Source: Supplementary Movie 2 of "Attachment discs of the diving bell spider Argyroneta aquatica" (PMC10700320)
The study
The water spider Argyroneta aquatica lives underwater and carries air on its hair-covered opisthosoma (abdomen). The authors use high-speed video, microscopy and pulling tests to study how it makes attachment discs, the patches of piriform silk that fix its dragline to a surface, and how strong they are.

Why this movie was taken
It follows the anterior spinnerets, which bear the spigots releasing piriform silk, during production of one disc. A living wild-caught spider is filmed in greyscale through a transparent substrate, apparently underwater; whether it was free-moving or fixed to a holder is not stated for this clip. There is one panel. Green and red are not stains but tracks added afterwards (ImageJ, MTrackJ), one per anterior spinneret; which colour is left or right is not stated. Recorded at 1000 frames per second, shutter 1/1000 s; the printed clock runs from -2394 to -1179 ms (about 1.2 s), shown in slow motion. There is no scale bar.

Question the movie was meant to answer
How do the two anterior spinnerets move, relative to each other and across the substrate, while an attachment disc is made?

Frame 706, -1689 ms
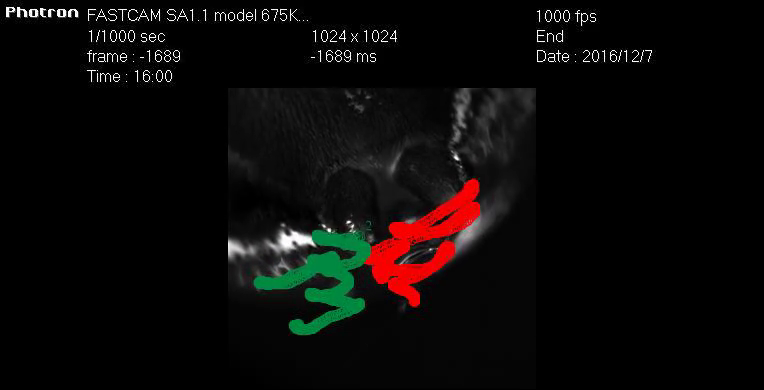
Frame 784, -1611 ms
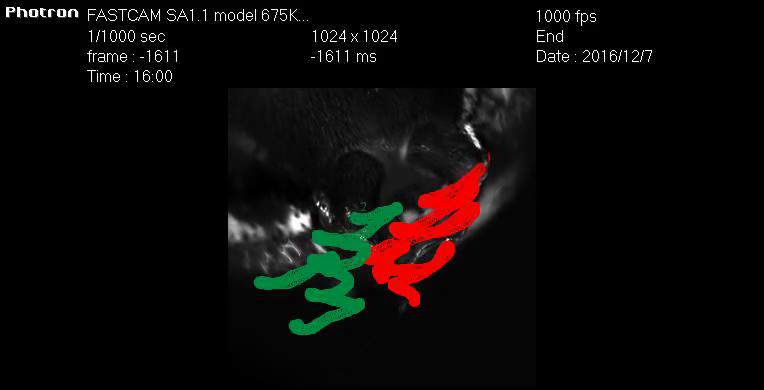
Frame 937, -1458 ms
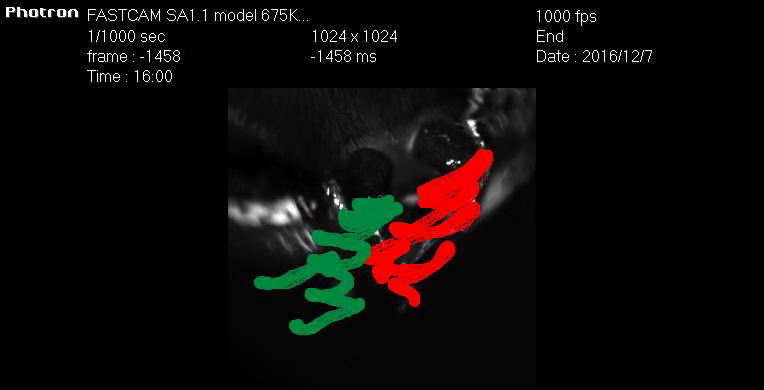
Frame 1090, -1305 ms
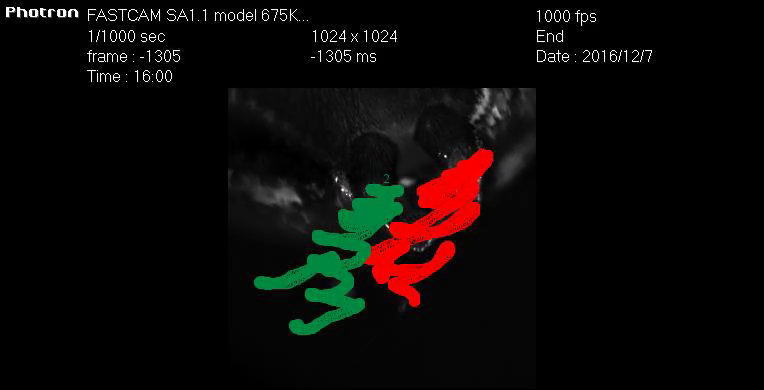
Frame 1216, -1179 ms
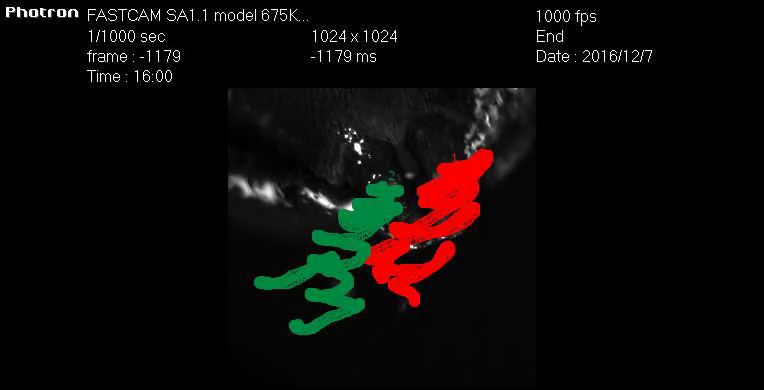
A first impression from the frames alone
Disc building may switch from a spreading mode to a packing mode, with stroke width and body advance falling together. Seen: in the opening around frames 784-799 the red-tracked spinneret still stretches into an oblique cylinder and reaches its most forward outer limit. In later openings (about frames 903-937 and 1042-1090) it stays a rounder dome, the green strokes pile into a compact patch, and the abdomen advances more slowly than between frames 484 and 799. The opening-closing rhythm does not slow: cycles take about 110-155 ms, against about 140-160 ms before. Inference: this looks more like a step after one particular cycle than a smooth decline. Stroke width and body travel could be controlled separately from rhythm, making a broad rear part and a denser front part. A gradual decline sampled over few cycles cannot be excluded.

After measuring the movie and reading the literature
Water-spider silk strokes taper; no rule of switching
In the one disc tracked here, a water spider made five wide silk-laying strokes and then two smaller ones after its body had nearly stopped moving forward, but a second filmed disc ran in a different order, so a fixed switch from spreading to packing is not supported.

The decisive test, a change point in many complete discs, could not be run: the source tracks of the other discs were not available, and nothing here measures silk density by spinning order. What follows rests on one tracked disc of seven cycles and one comparison disc.

To fix its safety line, the water spider opens and closes its two anterior spinnerets while the abdomen travels over the surface. The reader proposed that after the fifth opening it changes from spreading silk to packing it, with stroke width and travel falling together at an unchanged rhythm.

Part of this is there. The excursion between the tracked tips stays wide for five cycles (114, 121, 138, 132, 126 px, about 10 um per px) and is smaller in two of seven (91, 54 px). The abdomen, tracked on its cuticle, travels 13-28 px up the image between early openings and 4-9 px afterwards. Within this disc width and advance do correlate (r 0.44 or 0.79, depending on the axis), which favours the reader. Opening intervals do not lengthen, but the last closing interval, 164 ms, is the longest, and period is indistinguishable from constant.

The step is weaker than described. In a body-locked view free of the drawn tracks, the base gap falls only 12-13% from the fifth to the sixth opening; just one of seven openings, the last, is clearly small. The red spinneret keeps its outer limit; its return to the midline shortens first. A plateau with a ramp leaves the smallest residual, but seven cycles cannot exclude a step (p 0.095). The thick overlay adds to the packed look: Fig. 4 left, evidently the same disc, shows separate lines.

Movie 1 contradicts the coupling (0 of 1 repeats). There the abdomen first swings from side to side with little net travel, then advances 34-46 px per cycle; strokes shrink at the end while it still advances. Fig. 4 middle, possibly that same disc, is dense first and open later. Fig. 4 right ends wide, which also speaks against late shrinking as a general rule.

The best reading is late shrinking of strokes in a variable programme, seen in two of two filmed discs but not in every plotted one. Why strokes shrink is untested. The authors already plot this disc and say that movements follow no strict pattern; only the per-cycle numbers are added here.

A weak lead remains: in both filmed discs, early cycles with body swings have longer opening intervals (149 and 166 ms) than later straight ones (121 and 132 ms). It assumes 1 ms per frame in Movie 1 and is not significant in the main movie. Key terrestrial studies were not found in the open search, so I make no novelty claim.

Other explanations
1. True coupled switch after cycle 5 (the reader's view), about 12%. For: upward travel falls from 22-28 to 4-8 px and narrowing follows; r 0.79 on that measure; step p 0.057 for upward travel per closing cycle (best placed one cycle earlier, after cycle 4) and 0.095 for width. Against: the sixth cycle is intermediate; the base gap falls only 12-13% there; plateau-ramp leaves a smaller residual than the step for width (339 against 1035) and upward travel (45 against 71). In Movie 1 (1 of 1) width and advance do not fall together.
2. Two phases set by body swing, about 15%. For, in 2 of 2 filmed discs: early alternating sideways swings (main -36, +57 px; Movie 1 -52, +89, -73, +36, -59) and longer opening intervals (means 149 and 166 ms), then little swing (main 6, 21, 5, 14; Movie 1 10, 0, -3, -5) and shorter intervals (121 and 132 ms). Against: the main-movie period is not distinguishable from constant (p 0.95) and its last closing interval is the longest; in the main movie the swing stops about one or two cycles before the intervals shorten; in Movie 1 advance starts while swings are still large; 1 ms per frame is assumed there.
3. Overlay artefact, about 6%. The thick drawn track makes late strokes look merged; Fig. 4 draws the same strokes as thin lines. But the overlay-free kymograph also shows the reduced seventh opening.
4. Spinneret lift-off or defocus in the last cycle, about 7%. Height cannot be measured here.

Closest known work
Nearest: PMC10700320 (the source; opened). Same disc plotted, variability stated. What is left is only the per-cycle numbers for two discs. PMC8046689 (passages opened): cribellate spinneret kinematics; cites attachment-disc spinneret speeds of 0.6-34 mm/s from Wolff 2020; no change within a disc in the passages read. PMC11289648 (passages opened): pholcid anchors and glue glands; no stroke progression in the passages read. PMC12669833 (passages opened): wet adhesion of riparian discs; no spinneret strokes in the passages read. PMC11286164 (abstract only): looping silk made by spinneret, leg and body movements; another silk. The terrestrial disc-spinning studies cited by the source (refs 10-16) did not appear in the searches, so absence from print cannot be claimed.

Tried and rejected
Automatic nearest-neighbour label tracking lost the target; turning points come from checks (a check has gaps up to 72 frames in red). The first body-tracking script failed on a library argument, corrected in a check. Crease brightness as a Movie 1 opening signal gave irregular peaks; texture tracking replaced it. Texture displacement of the green base in the main kymograph drifted and showed no late step (13.5, 22, 11, 20, 12, 12, 11 px); it was unreliable and is not used for either reading. Fits with a constant, slope, step or plateau-ramp could not be separated with seven cycles.

